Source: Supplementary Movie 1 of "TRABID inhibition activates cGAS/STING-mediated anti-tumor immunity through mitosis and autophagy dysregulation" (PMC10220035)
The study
The authors compare mouse embryonic fibroblasts (MEFs) with and without Trabid (gene Zranb1), and human HeLa cells with and without TRABID knockdown, using time-lapse microscopy to ask whether this enzyme has a role in mitotic cell division.

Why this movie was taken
It is the control for the MEF knockout movies. Immortalised MEFs from Zranb1 flox/flox embryos were infected with adenovirus carrying luciferase (AdLuc) instead of Cre, so Trabid is not deleted. Lentiviral H2B-mCherry (red) marks the chromosomes; grey is the phase-contrast image (printed label "Bright Ph 2"), overlaid in a single panel. 20x objective, live cells, one image every 2 min, played at 5 frames per second. The printed clock runs from -9 to 242 without a unit; the 2 min interval fits minutes, and the matching figure gives time relative to the first frame in late G2. No scale bar is shown in the two frames available.

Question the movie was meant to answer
How do the chromosomes and the cell behave during division in a control MEF, and how long does it take?

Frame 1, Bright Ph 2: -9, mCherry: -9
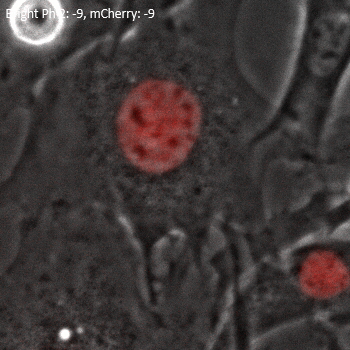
This fibroblast is still in interphase, with its genome inside an intact nucleus. H2B-mCherry, a histone built into nucleosomes, fills a large, smooth oval. Several bodies inside it are dark in phase contrast, most likely nucleoli, which a mouse cell normally dismantles as it enters mitosis; H2B-mCherry is hardly reduced over them, so the phase image, not a chromatin-free gap, reveals them. No separate chromosomes are resolved. The cytoplasm around the nucleus is thin, granular and low in phase contrast, so the cell is still flat and spread on its substrate. The large nucleus fits replicated DNA in G2, but size alone cannot prove it; the smaller labelled nucleus nearby belongs to another cell.

In mammalian cells generally, cyclin B-CDK1 then drives chromosome condensation, rounding and nuclear envelope breakdown. Spindle microtubules capture kinetochores, Aurora B in the chromosomal passenger complex helps correct faulty attachments, and the checkpoint restrains APC/C until all are attached. APC/C then triggers sister separation and mitotic exit, and an actomyosin ring divides the cytoplasm.

TRABID, known from other work to cleave K29- and K33-linked ubiquitin chains (PMC7948964), could influence any of these steps. Because AdLuc leaves Zranb1 intact, this cell should provide the baseline for timing, chromosome segregation and cytokinesis, with the virus infection itself controlled for.

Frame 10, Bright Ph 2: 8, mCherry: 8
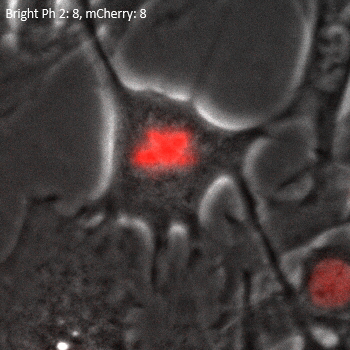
The cell has gone from late G2 through prophase into what looks like prometaphase, which supports the earlier G2 reading. The phase-dark bodies persist until about -1, then lose contrast and are hard to see by 2 to 4 while the nucleus keeps a sharp outline. This fits nucleoli dispersing, since rising CDK1 activity is known to shut down rDNA transcription.

The abrupt step falls between 2 and 8: H2B-mCherry draws into a smaller, brighter mass covering about half its former area, rough-edged by 6 and a compact, irregular cluster by 8. The neighbour's interphase nucleus does not brighten similarly, so this reports chromatin packing, probably by condensin. The smooth border is lost between 4 and 6, suggesting nuclear envelope breakdown about then, though no envelope marker shows it. Spindle microtubules are probably now gathering the chromosomes, but no clear metaphase plate has formed.

Over the same minutes the cell pulls in its margins, leaving concave edges, bare gaps and thin arms still anchored. Focal adhesion disassembly and RhoA-driven cortical contraction probably cause this early rounding.

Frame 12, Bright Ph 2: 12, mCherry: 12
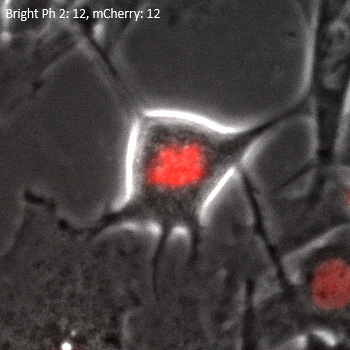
The cell is still in prometaphase, and its most obvious change is rounding. Between 8 and 12 its left and upper margins move inward and the body shrinks around the chromosomes. The phase halo along these edges brightens sharply, which fits a cell getting thicker as it gathers its cytoplasm. Actomyosin tension in the cortex, together with the osmotic pressure known to drive mitotic rounding, probably powers this and makes room for a spindle. The arms thin but stay anchored, probably through remaining integrin adhesions, which in other cells help orient the spindle and guide respreading.

The chromosomes shift with the contracting body and keep a compact, lumpy cluster whose outline changes every 2 min. That fits microtubules capturing and moving kinetochores, although rotation of the whole mass could contribute. No plate is visible, so unattached kinetochores are probably keeping the checkpoint active and APC/C restrained; a tilted plate is less likely but not excluded.

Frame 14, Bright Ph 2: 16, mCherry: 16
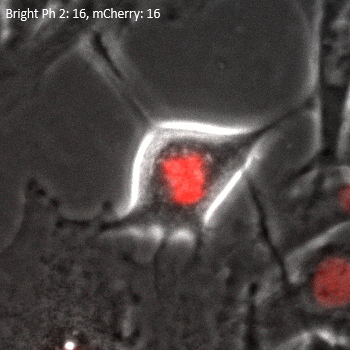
The chromosomes are still in prometaphase, about 10 minutes after the probable nuclear envelope breakdown, but the spindle now seems to be reorganising them as a group. The H2B-mCherry cluster goes from broad at 12 to nearly square at 14. By 16 it is a tapered block, narrower across its former long axis and longer at right angles to it. This steady change could be early congression, with kinetochore motors and microtubule dynamics drawing chromosomes toward a forming equator. It could also be the whole spindle turning or tilting, since spindle poles are unlabelled. The block is still too thick to call a metaphase plate, so the checkpoint is probably still on.

The cortex keeps contracting: the margins facing open gaps move further inward, and the chromosomes shift with the shrinking body. The arm reaching the upper neighbours has thinned and the one on the left is beaded, as retracting processes often become, yet several arms stay anchored and rounding is incomplete.

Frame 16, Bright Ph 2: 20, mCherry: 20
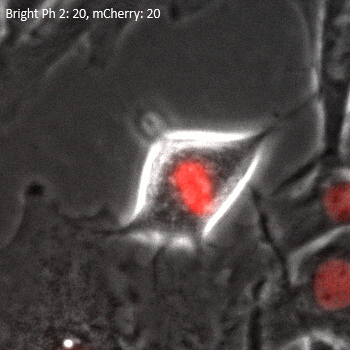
The chromosomes are now gathering into a band, so this cell looks to be in late prometaphase, about 14 minutes after probable envelope breakdown. The H2B-mCherry block loses its broad end and becomes a narrower, elongated bar by 20. This continued narrowing favours congression toward a spindle equator, though some turning of the spindle may add to it. The bar is still thick and uneven, so a finished metaphase plate is not established and some kinetochores may still be signalling to the checkpoint.

Meanwhile the arm toward the upper-left neighbours lets go at its far end. By 18 its tip has recoiled about halfway, and by 20 only a small knob remains at the cell corner, probably a lost adhesion releasing a stretched, contractile process. The body and chromosomes shift away from that side, toward the remaining anchors. The bar lies roughly across the line between the thinning left and right arms, which fits spindle orientation by retained adhesions, but the poles are unseen.

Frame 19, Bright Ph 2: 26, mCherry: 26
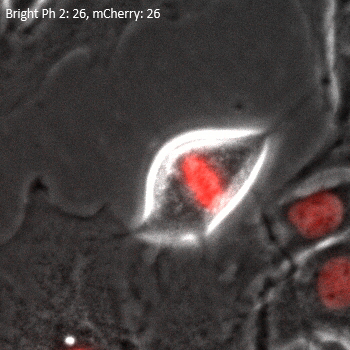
The chromosomes are now close to a metaphase plate, about 20 minutes after probable envelope breakdown. The H2B-mCherry bar changes little at 22, then narrows modestly and gains straighter, more parallel sides by 26, fitting the last chromosomes congressing to the equator. No chromosome mass lies clearly away from the bar, though a small one could be missed. The sister sets have not separated, so APC/C is probably still restrained while the last attachments are made or corrected.

The cortex finishes letting go of the upper-left arm. Its knob is gone by 22, probably drawn into the body, and the sharp corner it held becomes a smooth curve by 24. Cortical tension and internal pressure would round a corner once its anchor is lost. The two opposite arms still hold the cell in a lemon shape, with the bar across its long axis. That strengthens the case for a spindle aligned between the remaining anchors, although its poles are unseen.

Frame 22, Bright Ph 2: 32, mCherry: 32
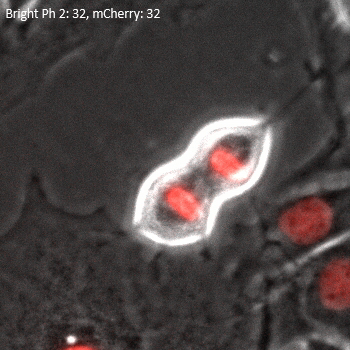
The cell has satisfied its checkpoint and entered anaphase, and it is already starting cytokinesis. The plate holds nearly unchanged through 28, but by 30 two parallel H2B-mCherry bars lie side by side, putting anaphase onset about 22 to 28 minutes after probable envelope breakdown. APC/C-Cdc20 has presumably had securin and cyclin B destroyed, freeing separase to cut cohesin. By 32 the sister sets are nearly twice as far apart, similar in size, with no lagging chromosome or bridge resolved between them.

They separate along the line between the two arms, confirming the inferred spindle axis. The cell lengthens along it, so spindle elongation (anaphase B) probably adds to poleward movement.

Between 30 and 32 the cortex pinches in from both sides midway between the sets. The midzone has probably activated Ect2 and RhoA there, driving an actomyosin ring. The lower-left arm fades from view, while the opposite one remains.

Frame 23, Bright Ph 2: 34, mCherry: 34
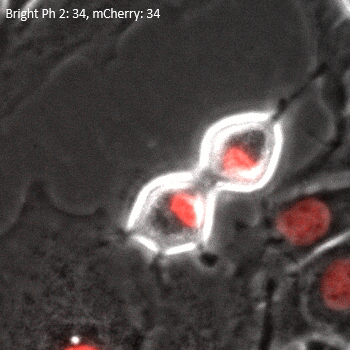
The cell is now deep in cytokinesis, with its furrow closing fast: in 2 minutes the waist shrinks to less than half its width, leaving two rounded daughters joined by a short neck. An actomyosin ring guided by the spindle midzone probably drives this, compacting midzone microtubules into the future intercellular bridge. No H2B-mCherry is resolved in the neck, so the furrow seems to be closing on chromosome-free cytoplasm. The cytoplasm is still continuous, so abscission has not been shown.

The sister sets move roughly another quarter farther apart, less than in the previous interval, so this cell is probably passing from late anaphase into telophase. They remain compact, with no sign of decondensation; the envelope is unlabelled.

At the outer ends, the upper daughter's arm darkens and gains a swelling, and dark protrusions grow at the lower daughter's corners. Falling CDK1 activity may be letting polar cortex begin respreading along retained anchors. The lower side therefore probably never fully detached, despite its arm fading at 32.

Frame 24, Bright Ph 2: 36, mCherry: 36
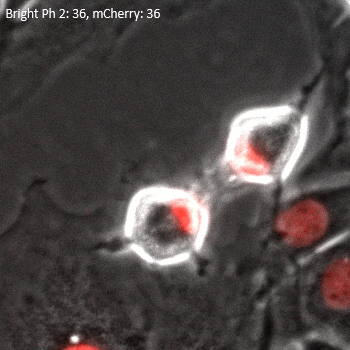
The contractile ring has finished, or nearly finished, pinching: the neck that joined the daughters at 34 is gone, replaced by a gap crossed only by faint, wispy material. A thin intercellular bridge probably remains there, built around compacted midzone microtubules, since abscission in cultured cells usually comes much later. No midbody is resolved and no H2B-mCherry spans the gap.

The daughters now pull apart, mainly because the upper one moves toward its anchored arm, which shortens and thickens. A dark process appears at the opposite corner of that daughter, and the lower daughter extends one outward. Adhesion-based traction therefore probably adds to the separation, although both bodies are still rounded.

The chromosome sets gain about another quarter in distance, but the upper set lags behind its own cell body, so both now sit on the bridge-facing side. Daughter-cell movement thus probably accounts for much of this gain, more than the spindle. The phase halo overlaps the chromatin, so its apparent broadening is not evidence of decondensation.

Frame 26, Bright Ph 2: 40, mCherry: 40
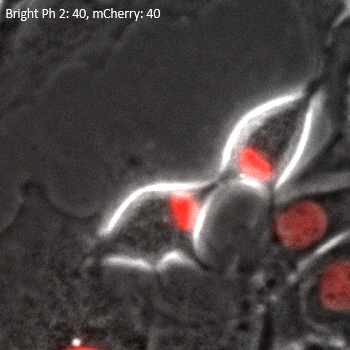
The daughters are leaving mitotic rounding and flattening back onto the substrate. Their bright phase halo, widest at 34, thins by 38 and covers about half its peak area by 40. By 40 the upper daughter is lens-shaped along its anchored arm, and the lower one has widened into its corner processes. This early flattening takes only about 4 to 6 minutes, faster than rounding did, which fits retained adhesions offering ready footholds. In other cultured cells, daughters respread along retraction fibres into the mother's footprint (PMC7614879). Falling CDK1 activity, Rac- and Arp2/3-driven protrusion and renewed integrin adhesion probably power it.

A continuous dark strand now joins the daughters, visible at 38 and thinner by 40. This strongly supports the intercellular bridge inferred earlier: the ring has closed around it and abscission has not occurred. No H2B-mCherry is resolved within it, and no midbody is distinct.

The chromosome sets stop separating, so spindle elongation has probably ended and the bodies spread outward around them. Both sets remain compact blocks, brighter than interphase neighbours, beside the bridge. The cell is therefore probably in telophase, with no clear decondensation yet.

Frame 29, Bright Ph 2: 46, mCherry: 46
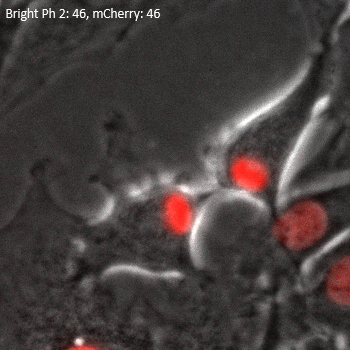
The daughters have moved from late telophase toward early G1, and both have begun active respreading. Until 44 their bodies widen gradually behind smooth margins, but the lower daughter is probably already reaching out. From 42 dark, branching tips advance into the open gap ahead of it, and by 46 a faint, thin sheet appears to join them to its edge, over ground the mother had covered. Between 44 and 46 the edges facing the gap break into uneven, ruffled fronts, and the lower daughter also spreads outward at its far end. Rac- and Arp2/3-driven actin is probably replacing contractile cortex there.

The angular H2B-mCherry blocks become smooth, slightly fuller ovals, most visibly by 46. This fits a re-forming envelope, nuclear import and the start of decondensation, although both are still far brighter and smaller than interphase neighbours, and no nucleoli are resolved.

The nuclei stop separating and even draw slightly closer as the upper one shifts toward the bridge, so traction is no longer pulling the daughters apart. Part of the dark strand persists beside the lower nucleus, but the spreading edges obscure the rest, so abscission cannot be judged.

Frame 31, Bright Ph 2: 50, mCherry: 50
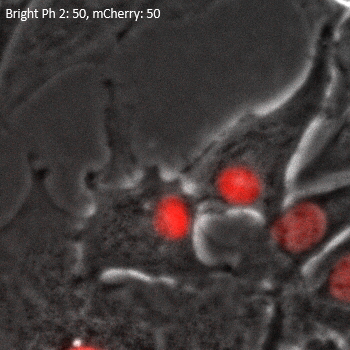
Both daughters are rebuilding interphase nuclei, which strengthens the early G1 reading. Their H2B-mCherry ovals fill out steadily through 48 and 50, and the upper one becomes nearly round, dimmer and slightly textured. The same histone is being spread through a larger volume, which fits nuclear import swelling a sealed envelope while chromatin loosens. Both remain smaller and brighter than interphase neighbours, without clear nucleoli.

Respreading speeds up. The lower daughter drives its thin sheet out into a long process, roughly as long as the mother's nucleus, whose dark tip nears the upper-left neighbours by 50. The mother's arm had let go of those neighbours during rounding, so retraction fibres left behind may be guiding its return. The upper daughter fills the notch facing the open gap with a thin, streaked sheet, where its thick halo fades. On the other side, the bare space between them shrinks and becomes squarer as cell edges push in, probably lamellipodia driven by Rac and Arp2/3.

The nuclei again draw slightly closer, mainly because the upper one moves toward the bridge side. Microtubule or actin forces on the nucleus may move it, or the cell body may be recentring. The overlapping sheets hide the bridge, so abscission is still undetermined.

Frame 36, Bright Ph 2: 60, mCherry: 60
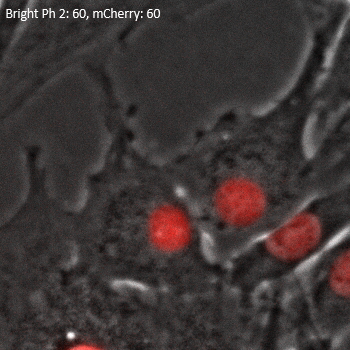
The daughters are settling into early G1 as separate, flattening cells with interphase-like nuclei. The upper nucleus grows by roughly half in area, becomes a smooth circle close to its neighbour's size, and dims. The lower nucleus also swells and dims but stays smaller and brighter, perhaps because its cell spreads less. Summed H2B-mCherry is nearly equal in the two, each about half of the mother's before mitosis. The chromatin was therefore shared evenly, and the dimming is the same histone spread wider as import and decompaction probably continue. Faint mottling appears, without clear nucleoli.

Respreading closes the open ground on both sides. By 54 to 56 the lower daughter's process reaches the upper-left neighbours, then broadens at its base and divides the large gap in two. The upper daughter appears to send a thin sheet into the bare space between the sisters: its curved front advances and breaks up between 50 and 56, and by 58 a wedge lies against the labelled neighbour. Actin-driven lamellipodia probably do both. The nuclei stop drawing closer, fitting cell-body recentring.

A bright margin still separates the daughters. A short dark strand crosses its break from about 54 and resolves into two dots by 60, which could be bridge or midbody material, but abscission remains unproven.

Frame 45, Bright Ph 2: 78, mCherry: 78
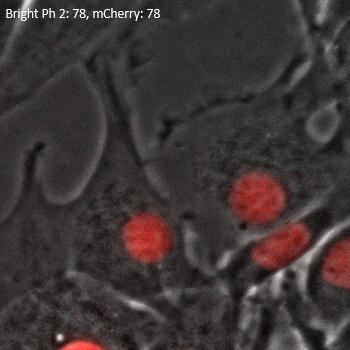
The sister cells are now moving apart as early G1 cells, which reverses the earlier pause. Their nuclei hardly separate until 62, then draw apart steadily until the distance is about half again larger at 78. The spindle is long gone, so actin-based protrusion, adhesion and nuclear positioning in each cell probably drive this.

The upper daughter advances a dark, ruffled front into the open gap and fills its notch, while a broad, smooth, granule-poor sheet, probably lamella, opens between the nuclei. Across the cell from this front, the upper part of the bright margin between the daughters fades by 66, which fits flatter, touching edges.

Both nuclei enlarge modestly, and the lower one dims toward its sister, so chromatin decompaction probably continues. Distinct nucleoli remain unresolved.

The two dark dots separate with the daughters, and no strand is resolved between them. If they are bridge remnants, this favours abscission, but a thin bridge or unrelated vesicles cannot be excluded.

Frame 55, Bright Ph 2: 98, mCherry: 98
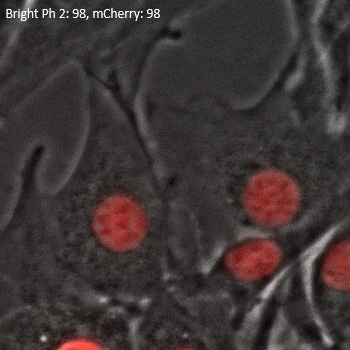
The sisters keep migrating apart while their nuclei mature in G1. Their nuclear separation grows by roughly another third, with the lower daughter moving farther. Its nucleus enlarges by about a third in area and dims until it nearly matches its sister, whose growth is slowing, so the lower cell is catching up in chromatin decompaction. Both nuclei now show coarser mottling. Dark patches recur in the lower one from about 88, and these are probably re-forming nucleoli, though noise prevents a firm count.

The lower daughter's bright inner margin fades gradually, and a thinner line emerges beside it from about 88. This fits a flattening edge, and the line probably marks a low border between the sisters. The upper daughter's front advances modestly at its end nearest the lower cell while ruffles darken and fade along it, as actin protrusion and retraction alternate.

One dark dot moves along the intersister border, while the other stays near the upper nucleus. Their widening gap without a resolved strand again favours abscission, but only if they are bridge remnants.

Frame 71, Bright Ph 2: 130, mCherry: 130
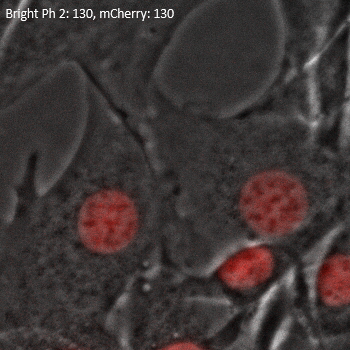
The sisters are consolidating as flat G1 cells, and their nuclei are still growing. The upper nucleus gains about two-fifths in area and the lower about three-tenths, so growth in the upper one has picked up again. Its summed H2B-mCherry hardly changes, so its steady dimming is the same histone spread over a larger area. Nuclear import and chromatin decompaction would do this, and so would flattening, which MEF nuclei undergo during G1 in other work (PMC6726894). Its mottling sharpens into about ten discrete phase-dark bodies by 130, over which H2B-mCherry is not reduced. They are probably small re-forming nucleoli, which in other cells later fuse, but dense heterochromatin is possible.

Separation slows: the nuclei move only about a tenth farther apart, mainly by movement of the lower one. The upper daughter's ruffled front becomes a smooth, concave edge by 120, so protrusion there has probably given way to contractile actin arcs. The line between the sisters fades, fitting flatter contact.

The labelled neighbour's nucleus shifts away beside a sharpened margin and becomes only slightly smaller and brighter, perhaps because the spreading daughter crowds it. No strand links the dark dots, leaving abscission likely but unproven.

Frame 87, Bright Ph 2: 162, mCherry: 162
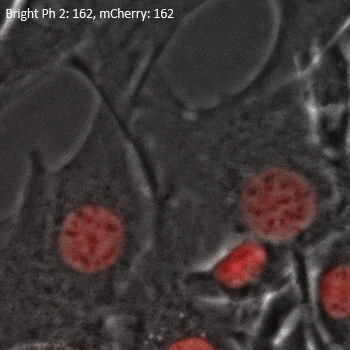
The sisters remain in G1 and are still slowly maturing. Nuclear growth has slowed: the upper nucleus gains about a fifth in area and the lower about a sixth, roughly half as much as before. H2B-mCherry keeps thinning out in the upper nucleus while its total hardly changes, as further decompaction or flattening would predict. Phase-dark bodies persist there and become clearer in the lower nucleus. Their persistence supports real nuclear structures, probably nucleoli, although heterochromatin remains possible. They remain numerous, with no clear fusion.

The nuclei move about a seventh farther apart, almost entirely because the lower one travels away. From about 146 the border between the daughters regains a bright edge, which fits local thickening or partial retraction, so contact is not simply flattening. The upper daughter's front ruffles briefly at 136 to 146, then smooths after a small advance, as protrusion gives way to contractile arcs.

One dark dot stays beside the upper nucleus. The other spreads into a patch at about 146 to 150, then becomes a short dark dash where the cell edges meet. That changing shape fits a membrane fold or ruffle as well as a bridge remnant, so abscission remains unproven.

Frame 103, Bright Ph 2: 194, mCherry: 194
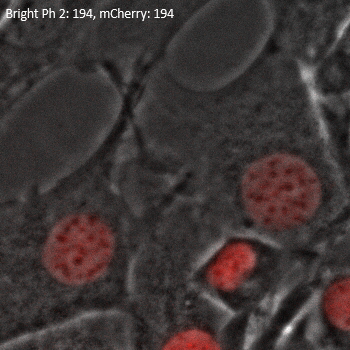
The sisters stay in G1 and keep growing, but ever more slowly. Each nucleus gains about an eighth in area, clearly less than before in the upper one and somewhat less in the lower. H2B-mCherry dims in both while its total stays nearly constant, probably through continued import, decompaction or nuclear flattening. Phase-dark bodies sharpen in the lower nucleus and persist in its sister without falling in number, so fusion is not apparent, fitting small nucleoli or heterochromatin.

The nuclei move about a tenth farther apart, now through movement of both. Between the cells, the smooth border breaks into curved edges and short dark streaks, mostly after 184. Overlapping ruffles probably form as each margin protrudes and retracts.

The upper daughter's front advances modestly into its gap. Around the lower daughter, a finger between two gaps withdraws, leaving one smooth concave edge, and another gap enlarges beyond its far side from 178. Contractile retraction probably dominates there. The dot beside the upper nucleus persists, but abscission remains unproven.

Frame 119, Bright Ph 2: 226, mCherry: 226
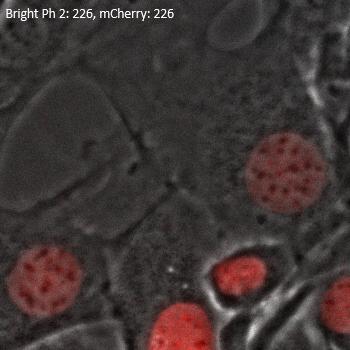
The sisters remain in G1, and their nuclear growth has nearly levelled off while the cells separate faster. Each nucleus gains less than a tenth in area, so post-mitotic import, decompaction and flattening are probably nearing completion. Phase-dark bodies persist in both and look coarser in the lower nucleus, but fusion cannot be established.

The nuclei move about a quarter farther apart, mostly through the lower daughter, which speeds up from about 194. Between 200 and 202 the process that reaches from its side into the narrow strip between the two gaps lets go, and its end recoils into a dark knob that is gone by about 214. Because the cell was already moving faster, its own traction probably helped to pull this last hold loose, with actomyosin contraction drawing in the slack. It leaves a smooth area of bare substrate or very thin lamella. The upper daughter's front instead advances until its gap is a small remnant, so protrusion dominates there.

A third, labelled cell shifts its nucleus inward, and its granular cytoplasm probably lies between the sisters, so part of the border there may now be this neighbour's. The dot beside the upper nucleus persists, and no bridge is resolved; abscission is likely but unproven.

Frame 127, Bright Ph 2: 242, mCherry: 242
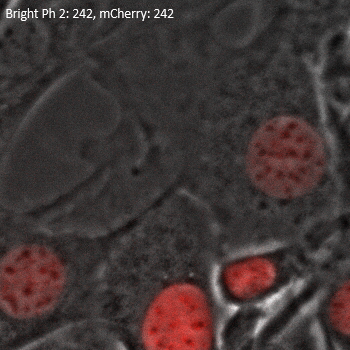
The sisters end the movie as separate, flat G1 cells. The upper nucleus has stopped growing measurably and keeps its phase-dark bodies, so post-mitotic rebuilding there is probably nearly complete; the lower nucleus reaches the image edge and can't be measured fairly. The nuclei move nearly another tenth apart, now through both cells.

The third cell's nucleus and granular cytoplasm shift inward between them, and its edge toward the upper daughter brightens from about 230, so the border there belongs at least partly to this neighbour. Around the smooth area, a straight margin gives way from about 236 to nested curved edges, probably thin lamellae protruding and retracting, though their owner is unclear. The dark dot travels with the upper nucleus. Abscission remains likely but unproven, although more than three hours have passed since furrowing and normal adherent human fibroblasts abscise in about 2 to 3 hours (PMC5823655).

Overall, this control cell took about 22 to 28 minutes from probable envelope breakdown to anaphase, finished furrowing within about 6 more, and gave two mononucleate daughters sharing H2B-mCherry almost equally, with no resolved bridge, laggard or micronucleus.

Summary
This control fibroblast completed one apparently normal division (clock taken as minutes). It began in late G2 at -9, flat and with an intact nucleus. Between 2 and 8 its chromatin compacted to about half its area, losing its smooth border by 6, probably at envelope breakdown driven by CDK1. The cortex retracted while the chromosomes congressed, probably on spindle microtubules, into a near-complete metaphase plate by 26. The sister sets first appeared apart at 30, presumably after the checkpoint released APC/C and separase cut cohesin. The furrow, probably an actomyosin ring, appeared by 32 and had closed to a thin connection by 36; a strand seen at 38 to 40 is probably the intercellular bridge. The daughters flattened from 38 and ruffled by 46, as their chromatin blocks became smooth ovals. The lower one sent a process back to its neighbours by 54 to 56, and a process from its side let go at 200 to 202. Over three hours the sisters moved apart in G1 while their nuclei enlarged and H2B-mCherry dimmed at nearly constant total, fitting import, decompaction and flattening. The upper nucleus gained about 42, 21, 13 and 7% in successive 32-minute spans from 98, then stopped. The molecular steps are inferred from other work, since only histone was labelled.

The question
Partly answered. For this cell, chromosome and cell behaviour through furrowing is clear: compaction by 6 to 8, a near-complete plate at 26, two similar sister sets at 30 to 32, and a closed furrow at 36. Probable envelope breakdown to anaphase took about 22 to 28 minutes, and to furrow closure about 28 to 34. Frames 46 to 242 show two mononucleate daughters, each with about half the mother's H2B-mCherry, and no laggard, bridge or micronucleus resolved; the paper's knockout movies, imaged the same way, do show such chromatin fragments. Abscission was never seen, so total division time remains open. Envelope, spindle and kinetochores were unlabelled, and small errors could be missed at 20x. One cell cannot define normal variation or show what Trabid does.

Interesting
1. The plate formed across the line between two retained arms, the daughters respread along them (20 to 46), and the lower one then regrew a process toward neighbours the mother had let go (42 to 56). Adhesions and retraction fibres may store the mother's shape, as in other cells (PMC7614879). The geometry is clear, but cause is not. Test by laser-cutting one arm or using micropatterns, with spindle poles labelled.

2. By 242 the upper daughter's nucleus had roughly 85% of its mother's area at -9 but only about half her H2B-mCherry; the lower one had about two-thirds of that area at 226. Spreading, import and nuclear flattening, known in G1 MEFs (PMC6726894), may set nuclear area more than DNA content does. I am fairly sure of the areas, but not of volume. Measure volume in 3D and DNA content, on soft or confining substrates and with import slowed.

3. Each daughter still had about 10 to 15 small phase-dark nuclear bodies by 234, with no fall in number; the mother had a similar number, but her largest was about 1.5 to 2 times bigger. Nucleolar fusion may be slow here, but H2B-mCherry is not reduced over these bodies, so dense heterochromatin is also possible. I am moderately confident in the size difference. Test with live fibrillarin or nucleophosmin imaging into late G1, alongside a heterochromatin marker.

